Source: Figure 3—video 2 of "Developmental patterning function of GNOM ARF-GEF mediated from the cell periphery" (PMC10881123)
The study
The authors ask where in the plant cell GN, a regulator of ARF small GTPases needed for developmental patterning, acts. They compare it with its homologue GNL1 and test its relation to endocytosis and secretion, using live imaging, mutants and chimeric proteins.

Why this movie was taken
GN at the plasma membrane had been linked to clathrin-mediated endocytosis, so GN and clathrin were filmed together in a double marker line (GNpro:GN-GFP 35Spro:CLC-mKO). This file is the red channel alone, shown in greyscale: CLC-mKO, clathrin light chain fused to monomeric Kusabira Orange, which marks the clathrin coat. The green (GN-GFP) and merged channels are separate files. Single panel; epidermis of the early elongation zone, in excised root tips of 7-day-old seedlings, no drug treatment mentioned. TIRF microscopy shows the plasma membrane and the cytosol directly beneath it. Channels were taken sequentially, 200 ms exposures, 1 s between frames; printed clock 00:01 to 01:40 (min:s). Scale bar 2 µm.

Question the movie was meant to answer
How is clathrin distributed at and near the cell surface, and how does its signal behave over time, for comparison with GN-GFP in the same field?

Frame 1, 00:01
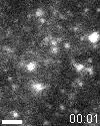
Clathrin in this root epidermal cell is split between at least two kinds of structure at the cell cortex. Clathrin triskelia, each made of heavy chains carrying light chains such as the CLC-mKO reporter, assemble into coats that help bend membrane into vesicles. In plant cells they do this at the plasma membrane, where the TPLATE and AP-2 adaptor complexes recruit them for endocytosis, and at the trans-Golgi network/early endosome (TGN/EE), where ARF GTPases and AP-1 are involved. In other Arabidopsis root studies, a plasma membrane coat typically lasts some tens of seconds before its vesicle leaves and uncoats.

CLC-mKO now marks many small, dim foci, close to the blur limit of the microscope, which are probably coated pits at different stages of assembly. A handful of far brighter bodies, up to about 1 µm across, are too large for single pits and are more likely TGN/EE lying just beneath the membrane, though clustered pits could also contribute. The haze between them probably includes unassembled clathrin and out-of-focus organelles.

A single frame cannot separate these classes. Over the next 100 s, pits should appear and vanish in place, whereas TGN/EE should travel, giving a reference for whether GN-GFP structures share clathrin's positions and lifetimes.

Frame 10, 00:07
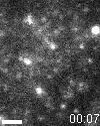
The two clathrin populations now separate by behaviour, which supports the earlier reading. Several dim CLC-mKO foci flicker but hold their positions through these 6 s, as expected for coated pits anchored in the plasma membrane and growing for longer than this interval. Meanwhile the largest bodies shift roughly 0.3–0.7 µm in different directions, so this is not drift of the root. Such movement fits TGN/EE in the cortical cytoplasm, probably pushed along actin by myosin, and makes static pit clusters an unlikely explanation for them.

One bright body and its neighbour turn diffuse within about 1 s and are lost by 00:03. They probably moved deeper, out of the thin illuminated layer, since a whole organelle's coat is unlikely to disassemble so fast. The reverse happens near the centre, where hazy clathrin sharpens between 00:05 and 00:07 into a new bright body; another organelle has probably come up to the membrane.

A small focus emerges over the last 1–2 s, and another fades by 00:05. These could be pits starting and finishing, or small clathrin-bearing carriers passing near the membrane; CLC-mKO alone cannot distinguish them.

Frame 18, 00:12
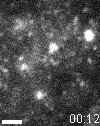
The cell's large clathrin bodies keep moving independently, some travelling and some staying local, as expected for TGN/EE carried intermittently by cytoplasmic transport. The brightest body leaves the imaged area by 00:11, and an equally bright one lies about 0.8 µm from its 00:07 position at 00:12. It may have returned, or a second TGN/EE may have risen into the illuminated layer; 1 s sampling cannot decide. Another body spreads and dims, probably sinking, while the central one brightens almost in place, perhaps settling closer to the membrane.

The clearest contrast is between neighbours: one bright body overlaps a small CLC-mKO focus at 00:09 and then moves off about 0.9 µm, leaving a focus at its original site. That focus is probably a plasma membrane pit and the body an organelle passing beneath it.

Several other dim foci hold position throughout, consistent with pits. Others vanish within 2–3 s, and one shows only around 00:10; the shortest-lived are more likely passing carriers or aborted coats than completed endocytic events.

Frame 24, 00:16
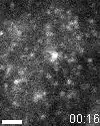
The large clathrin bodies move in bursts and pauses, strengthening their reading as TGN/EE carried intermittently on cytoskeletal tracks, probably actin. The brightest shifts about 1 µm between 00:12 and 00:13, then is lost by 00:14; it lay near the field's edge, so it may have travelled out sideways or sunk. The central body stays put until 00:13, then elongates and moves about 0.8 µm by 00:16, so its earlier stillness was a pause. The left-hand one covers about 1.6 µm, slowing to a near stop, while the lower one fades almost in place, probably moving deeper.

By contrast, one dim CLC-mKO focus keeps its position at every time point, as a pit should. Another emerges faintly at 00:14 and strengthens in place through 00:16, possibly a coat gathering triskelia. Two foci beside the central body brighten at 00:15 and largely fade within a second; these could be carriers or organelle fragments rather than completed endocytic events.

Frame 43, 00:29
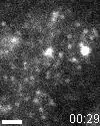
The TGN/EE population at this cortex turns over by movement more than by coat assembly. The clearest case is a body absent until 00:26, when only a small CLC-mKO focus marks the place; one second later a large body is there, and by 00:28–00:29 it is among the brightest in the field. Building so much coat in about 1 s is very unlikely, so an organelle probably rose toward the membrane. The earlier focus keeps its position and now forms a small lobe at the body's edge, so it is probably a pit that the organelle came to lie against.

The central body slides about 0.8 µm by 00:20, then stays within roughly 0.2 µm and bright for 9 s, perhaps tethered or simply off its track. The lower body sharpens again at 00:17, then dims, brightens and wanders within about 0.5 µm, so its earlier fade was probably a temporary excursion. By 00:29 several small foci occupy this area, either fragments or pits it had masked.

One dim focus keeps its place from 00:15 to 00:23 and is lost by 00:24. In other Arabidopsis roots complete endocytic events average about 42 s, and about half of the clathrin tracks belong to a class lasting about 9 s (PMC7012609), so this one is more likely a transient coat than a finished pit. Only a vesicle cargo marker could show whether endocytosis was completed.

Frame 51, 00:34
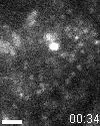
The TGN/EE-like bodies and the membrane foci uncouple clearly here. The brightest body is gone from its site within 1 s, by 00:30, leaving only brief haze beside it; it probably sank or travelled sideways, since shedding so much clathrin that fast is unlikely. The small CLC-mKO focus at its edge stays at the same spot through 00:34, though faint by then. It was there before the body arrived and has outlasted it, as expected for a pit anchored in the plasma membrane rather than a piece of the organelle.

The central body's long pause ends: it glides about 1 µm between 00:31 and 00:34, much slower than the earlier jumps, and stays bright and compact. A diffuse mass appears about 1 µm from it within the last second, more likely a second organelle rising into the illuminated layer than coat built there.

Several small foci hold position throughout. One near the departed body peaks at 00:32, dims at 00:33 and recovers at 00:34, so a one-frame dimming should not be counted as a pit finishing.

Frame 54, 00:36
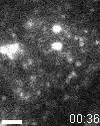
Clathrin-bearing organelles are moving up to the cortex in at least two places, which supports the idea that these TGN/EE-like bodies appear by movement rather than by coat assembly. The diffuse mass beside the central body seems to become a compact, very bright body by 00:35, about 1 µm away, and then stays within about 0.2 µm. This is probably one organelle rising into the illuminated layer and pausing, though 1 s sampling cannot exclude a different one arriving.

At the field's edge, hazy patches sharpen into two bright foci at 00:35 and become a mass nearly 2 µm across at 00:36. Haze preceding sharp signal fits approach from depth, and the size suggests several TGN/EE crowding together, although fusion cannot be judged. The central body slows to a near stop after its glide.

Several small CLC-mKO foci, including a pair away from these bodies, keep their positions, as plasma membrane pits should. The one beside the departed body's site recovers at 00:35 to about its earlier brightness, so this looks like flicker of a standing pit rather than new coat growth.

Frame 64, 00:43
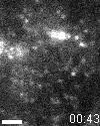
The two TGN/EE-like bodies converge, bringing their clathrin into one place at the cortex. They stay about 1.7–2 µm apart until 00:39, each jittering, then both move inward to about 1.5 µm at 00:41. By 00:43 they are replaced by one uneven, elongated mass, softer at one end. This is probably two organelles meeting or overlapping, with part tilting deeper, but fusion cannot be judged and one may have left unseen.

The large cluster at the field's edge shrinks to a compact body by 00:39, then gives way to hazy, granular clathrin over about 2 µm. Separate foci within it favour a loose group of TGN/EE elements over one fused organelle. Their dimming suggests part has sunk.

Meanwhile, two small CLC-mKO foci hold position in every frame, one near the converging pair and brightening by 00:43, the other well away from them. Lasting 7 s in place while organelles rearrange nearby, both behave like anchored pits. Foci visible for only one frame are more likely passing carriers.

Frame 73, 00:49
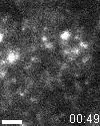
The paired TGN/EE separate again, so their earlier meeting was probably overlap rather than lasting fusion. The joint mass shortens by 00:45. By 00:46 it splits into a compact bright body and a diffuse partner, which becomes a haze and is lost by 00:49, probably sinking. The compact body moves about 0.5 µm away, then most of the way back.

At the field's edge, the granular clathrin condenses by 00:45, softens at 00:47 and is compact again at 00:49, barely moving. This weakens my loose-group reading: one TGN/EE changing depth or shape could do it. A lumpy patch over 1 µm across also appears below the compact body within the last 2 s, more likely organelle arrival than coat assembly.

Of two CLC-mKO foci beside the compact body, one fades in place, as a finishing pit might; the other dims at 00:45 but recovers. An isolated focus lower down disappears by 00:45, possibly a completed pit, though lifetime alone cannot show vesicle release.

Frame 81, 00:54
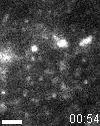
The clathrin-rich bodies at this cortex change shape as well as position, as expected for flexible TGN/EE membranes. The lumpy patch below the compact body at 00:49 gives way by 00:50 to one bright body about 1.4 µm away, which covers the site of the recovered CLC-mKO focus. It stays within about 0.6 µm and becomes a rod roughly 1.5 µm long by 00:54. This could be scattered elements gathering, or one organelle rising and being stretched along a track.

The compact body moves about 0.7 µm by 00:51, then pauses. Its "tail" at 00:54 points to a small focus that has held position since 00:51, so overlap with a pit is as likely as a tubule. The edge body slides about 0.6 µm by 00:53, then turns hazy, probably sinking.

On the other side of the compact body, a small bright element drifts in 0.2–0.4 µm steps until 00:53 and then jumps about 0.9 µm in the last second. Its motion marks it as a mobile carrier or TGN/EE element rather than an anchored pit. By contrast, a focus lower down brightens in place to 00:52 and then dims, behaving like a pit.

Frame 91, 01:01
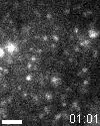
The central compact body leaves the cortical layer and uncovers the structures it lay against. It narrows at 00:55, turns diffuse by 00:56 and is lost by 00:57, probably sinking, as expected for a TGN/EE. Its "tail" remains in place through 01:01 as a separate CLC-mKO focus. This favours an overlapping plasma membrane pit over a tubule. A second focus about 0.9 µm away persists but dims by 01:01; it may be another pit or an organelle remnant.

The rod also uncovers something. At 00:55 it appears as two pieces, but the smaller one lies where a focus stood before this body arrived, so it is probably a pit exposed rather than a product of fission. The rest turns to haze, then one compact body at 00:57 travels about 1.4 µm by 01:01. A further hazy element appears at 00:58 and moves about 1.6 µm toward it by 01:00, probably another TGN/EE rising along a track. The edge body sharpens again from 00:55, so its haziness was temporary.

The small mobile body pauses until 00:57, then moves about 1 µm onto a standing focus, where the two cannot be told apart. That focus, another below it and one isolated focus persist at their sites, as pits should. Another nearby is much brighter at 01:01, through coat growth or a passing carrier.

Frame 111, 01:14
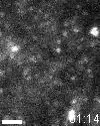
The TGN/EE-like bodies now show the full range of transport behaviour, from tethering to reversal. One stays within about 0.3 µm throughout and becomes more compact. Another seems to glide about 1.5 µm by 01:07, turning diffuse midway and sharp again, then goes back most of the way by 01:14. One organelle dipping and reversing, perhaps between actin tracks, explains this best, though a second body cannot be excluded. A body over 1 µm long comes in from the field's edge at 01:11 and is fully in view at 01:12, so here arrival by sideways movement is directly visible.

One CLC-mKO focus appears by 01:02, peaks around 01:07 and fades in place, nearly gone by 01:14, as a short-lived coat might. The focus that was bright at 01:01 dims sharply by 01:03, yet a weak focus recurs there until 01:14; a passing carrier over a pit now looks likelier than coat growth.

Sharp foci become scarce between 01:06 and 01:10 and are partly back by 01:14, while the organelles stay bright. Such recovery argues against bleaching; a slight change of focus is likelier than a real pause in endocytosis.

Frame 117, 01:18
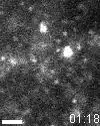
The TGN/EE population at this patch of cortex is largely replaced within 4 s, again by movement rather than new coat assembly. Two fuzzy CLC-mKO patches, under 1 µm apart at 01:16, give way to one very bright body between their sites and slightly above by 01:17; it then shifts about 0.8 µm and looks larger at 01:18. This is probably two parts of one organelle, or two organelles, rising and gathering, though fusion cannot be judged. A second body appears by 01:17 and probably travels about 1.3 µm in the next second, a speed that suits active transport along actin. Meanwhile the body at the field's edge is lost by 01:17, and the lower one fades to haze by 01:18.

Against this turnover, three small central foci and one above the departing lower body keep their positions, as membrane-anchored pits should. One pit candidate lies within about 1 µm of the new body yet does not follow it. Another focus fades in place and is lost by 01:17, possibly a pit finishing.

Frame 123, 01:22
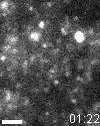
The brightest TGN/EE-like body makes a start-and-stop run of about 1.8 µm: it barely moves to 01:19, covers about 0.7 µm in each of the next two seconds, then slows to about 0.3 µm by 01:22. It stays large and compact, so its clathrin travels with it, probably hauled along actin.

The small CLC-mKO focus beside it does not follow, holding position until 01:21 and fading by 01:22, as a finishing pit might. Three others, well away from the body, last throughout.

The second body stretches out and resolves into two bright parts, which look joined at 01:20–01:21 and lie about 1.3 µm apart at 01:22. The upper part stays nearly still from 01:19 while the lower one moves away. This could be one TGN/EE pulled apart from a tethered end, or two overlapping elements separating; clathrin alone cannot show membrane fission. Hazy clathrin also gathers at the field's edge, probably further organelles rising.

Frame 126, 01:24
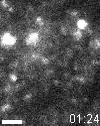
TGN/EE-like bodies keep exchanging at this cortex. The brightest one resumes its run, covering about 0.7 µm and then 0.6 µm in successive seconds while staying compact, so its slowing at 01:22 was another pause on a probable actin track. In the last second a diffuse patch appears close to where it had paused; this could be a trailing element or another organelle rising.

On the other side of the field, hazy CLC-mKO gives way by 01:23 to a very bright body, over 1 µm across at 01:24, again too fast for new coat assembly. Of the separated pair, the lower part stays within about 0.3 µm, blurring and brightening again, while the upper dims in place and then shifts. This weakens the idea that the upper part was a firm tether.

Several small foci hold position to 01:23, then dim or vanish together at 01:24. Separate pits are unlikely to finish in the same second, so a slight focus change is a likelier cause than synchronous uncoating.

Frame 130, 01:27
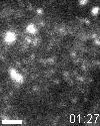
Transport at this cortex now looks partly coordinated. The brightest TGN/EE-like body runs on, covering about 0.9 µm in the first second and 0.5 µm in each of the next two. A dim neighbour brightens and travels the same way, 1.2–1.5 µm from it. Parallel actin tracks or local streaming could carry both. Two small CLC-mKO foci elsewhere also move roughly 0.8–1 µm in similar directions, so they are probably carriers or TGN/EE elements. At least two other foci hold position in every frame, ruling out whole-cell drift and behaving as pits. Most foci that faded together at 01:24 stay dim or come back only weakly by 01:27, while the organelles remain bright. A slight focus shift still explains this best, but their recovery is too incomplete to confirm it.

The diffuse patch behind the runner breaks into weak foci instead of following as a compact trailing body. Another body glides about 0.9 µm, leaving or uncovering faint foci near its original site.

Lower down, a compact focus gains a hazy partner, then becomes a rod about 1.8 µm long by 01:27. This is more likely an organelle rising alongside than coat growth; fusion cannot be judged.

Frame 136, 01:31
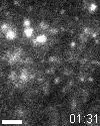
The TGN/EE-like bodies gather, sink and resurface within 4 s, so organelle traffic still dominates the clathrin signal at this cortex. A small bright body travels about 2 µm, at 0.4–0.7 µm per second, and comes to lie against the near-stationary central body by 01:31; contact or overlap is possible, but not demonstrable fusion. Beside it, a faint focus brightens sharply at 01:30, then shifts about 0.9 µm as a compact body with a tail. The foci I read as left behind or uncovered at 01:27 may therefore include an organelle that was rising.

The rod lasts until 01:28, then becomes two weak patches within a second, probably because both parts sink. The left-hand body lengthens and, by 01:31, has a separate focus about 1 µm away, so an element may be pulling away. The runner turns hazy at 01:29 and a compact body is back nearby at 01:31, consistent with a dip in depth.

At least two dim CLC-mKO foci away from these bodies stay in place, as pits should.

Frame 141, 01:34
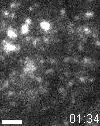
The bright clathrin bodies rearrange again by movement, and one resolves an ambiguity from the last note. The body with a tail moves about 1.3 µm, slowing from roughly 0.6 to 0.3 µm per second, probably along actin. Its "tail" stays behind as a small CLC-mKO focus at the same site through 01:34, so the tail was more likely an overlapping plasma membrane pit than part of the organelle.

Nearby, a hazy patch gives way within 1 s to a compact bright body, which shifts about 0.6 µm and then spreads. Haze preceding sharp signal again suggests a TGN/EE rising. The small body that met the central one remains beside it for 3 s and moves with it by 01:34, which favours attachment over a passing encounter, though not necessarily fusion. The former runner dims while moving back about 0.8 µm.

One focus fades by 01:33, as a finishing pit or departing carrier might. Another, lower down, holds position in every frame, as a pit should.

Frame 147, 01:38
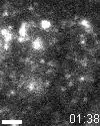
TGN/EE-like bodies still arrive mostly by movement, and here the approach itself is visible. A hazy clathrin mass below the upper bodies travels steadily toward them, in steps of about 0.4–1 µm per second, covering roughly 2.4 µm from 01:34 to 01:38. It stays blurred until 01:36, sharpens at 01:37 and is a bright body about 1 µm across at 01:38. An organelle probably rose into the illuminated layer while being carried along a track, rather than coat forming where the body ends up. Another haze, lower in the field, gains a bright core, perhaps a further arrival.

The pair I thought attached opens a gap at 01:35, then reconnects and forms a rod about 1.5 µm long by 01:38, so the case for stable attachment weakens. The lower edge body shifts outward about 0.6 µm by 01:37, leaving a small focus that seems to move toward the rod and reach its base. That suggests a mobile TGN/EE element rather than a pit; transfer or fusion cannot be judged.

Two CLC-mKO foci hold position throughout, as pits should. One outlasts the neighbouring haze; the other brightens in place, possibly a growing coat.

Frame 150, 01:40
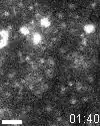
The TGN/EE-like bodies reshape and draw closer to the end. The rod shortens within 1 s to a compact body about 0.9 µm across, and the small element at its base is lost; they may have gathered or tilted deeper, but fusion cannot be judged. The body below it moves about 0.6 µm toward its neighbours and sharpens. At the field's edge, one mass separates into two parts, then becomes a curved form about 1.8 µm long around a darker centre. This could be a bent TGN/EE or adjoining elements, but the edge cuts it off.

The haze lower down loses its bright core by 01:39, so the arrival I suggested did not settle. The CLC-mKO focus that had been brightening in place vanishes in the same second. It had held that site for over 10 s while neighbours nearby stay visible, so a passing carrier or a change of focus is unlikely; it behaves like a pit whose vesicle left or uncoated, though release itself cannot be seen. At least four foci hold position, and another strengthens in place.

Overall, clathrin at this cortex is divided between mobile TGN/EE-like bodies and stationary probable pits, the comparison GN-GFP must be set against.

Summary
Clathrin in this root epidermal cell serves two membrane systems at the cortex. CLC-mKO marks dim, near-diffraction-limited foci, probably coated pits on the plasma membrane, and a few much brighter bodies, about 0.5–1 µm or larger, probably TGN/EE just beneath it. Other TIRF work on Arabidopsis roots reads large, highly mobile clathrin structures the same way (PMC7012609). Both are present at 00:01 and still at 01:40. The foci mostly stay in place, often for 8–18 s, and some brighten or fade there; one held for over 10 s vanishes within 1 s at 01:39. The bodies pause, run at roughly 0.4–0.9 µm per second and change shape, probably carried along actin. They also appear or vanish within 1–3 s, too fast for likely coat assembly, so they are probably rising into or leaving the illuminated layer; one hazy mass sharpens while gliding about 2.4 µm from 01:34 to 01:38. Two bodies converge by 00:43 and separate by 00:46. One makes a start-and-stop run from 01:18 to 01:27. Organelle traffic therefore dominates the bright clathrin signal, while pit-like foci persist among it.

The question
The movie answers this partly. Clathrin is distributed as many small membrane-associated foci, a few large mobile bodies and a diffuse haze (00:01, 01:01, 01:40). Foci hold position for seconds while bodies move nearby: 00:36–00:43, 00:54–01:01 and 01:18–01:22 show this best. The large bodies' signal changes mainly through movement, as at 00:26–00:30 and 01:16–01:18. Identities are inferred from size and behaviour, because no TGN/EE or pit marker is present. Pit lifetimes remain rough: dim foci drop out for single frames (00:33), and sharp foci become scarce together around 01:06–01:10 and 01:24–01:29 before recovering, probably through focus. Many visible stays are shorter than the roughly 42 s of complete endocytic events in other Arabidopsis roots, where about half of clathrin tracks fall in a 9 s class (PMC7012609). Overlap with GN-GFP, or its absence, cannot be judged from this channel.

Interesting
1. Pit-like foci repeatedly remain where a bright body had lain (00:12, 00:34, 01:01, 01:34). At one site a focus is visible before a body arrives at 00:27 and after it leaves at 00:30, and is again visible before and after a second body (00:48, 00:55). This could be chance overlap, or TGN/EE contacting endocytic sites, perhaps to receive cargo; fragments shed by the bodies could explain other cases. The foci's persistence is fairly secure, contact is not. Film TPLATE or AP-2 with a TGN marker such as VHA-a1, and compare encounters with randomised positions.

2. Bodies alternate pauses with runs, and several travel the same way at 01:24–01:27. This suggests shared actin tracks or local streaming; I am confident of the stop-and-go motion, less so of coordination. Disrupting actin stops TGN/EE movement in Arabidopsis hypocotyls but leaves pit dynamics largely intact in roots and hypocotyls (PMC7012609). Latrunculin B in this root line should therefore freeze the bodies and spare the foci, which would test both identities.

3. Bodies meet and separate (00:39–00:49, 01:31–01:40), and an edge mass becomes a curved form around a darker centre at 01:40. In the root elongation zone, clathrin-bearing parts of the TGN detach from the Golgi-associated TGN and later fragment (PMC7997971), so some of these bodies and their small satellites may be such released TGN. Overlap and cropping make this weak evidence here. Adding Golgi and TGN markers in fast volumetric imaging could tell detachment from overlap, and a photoconvertible TGN membrane protein could show exchange.

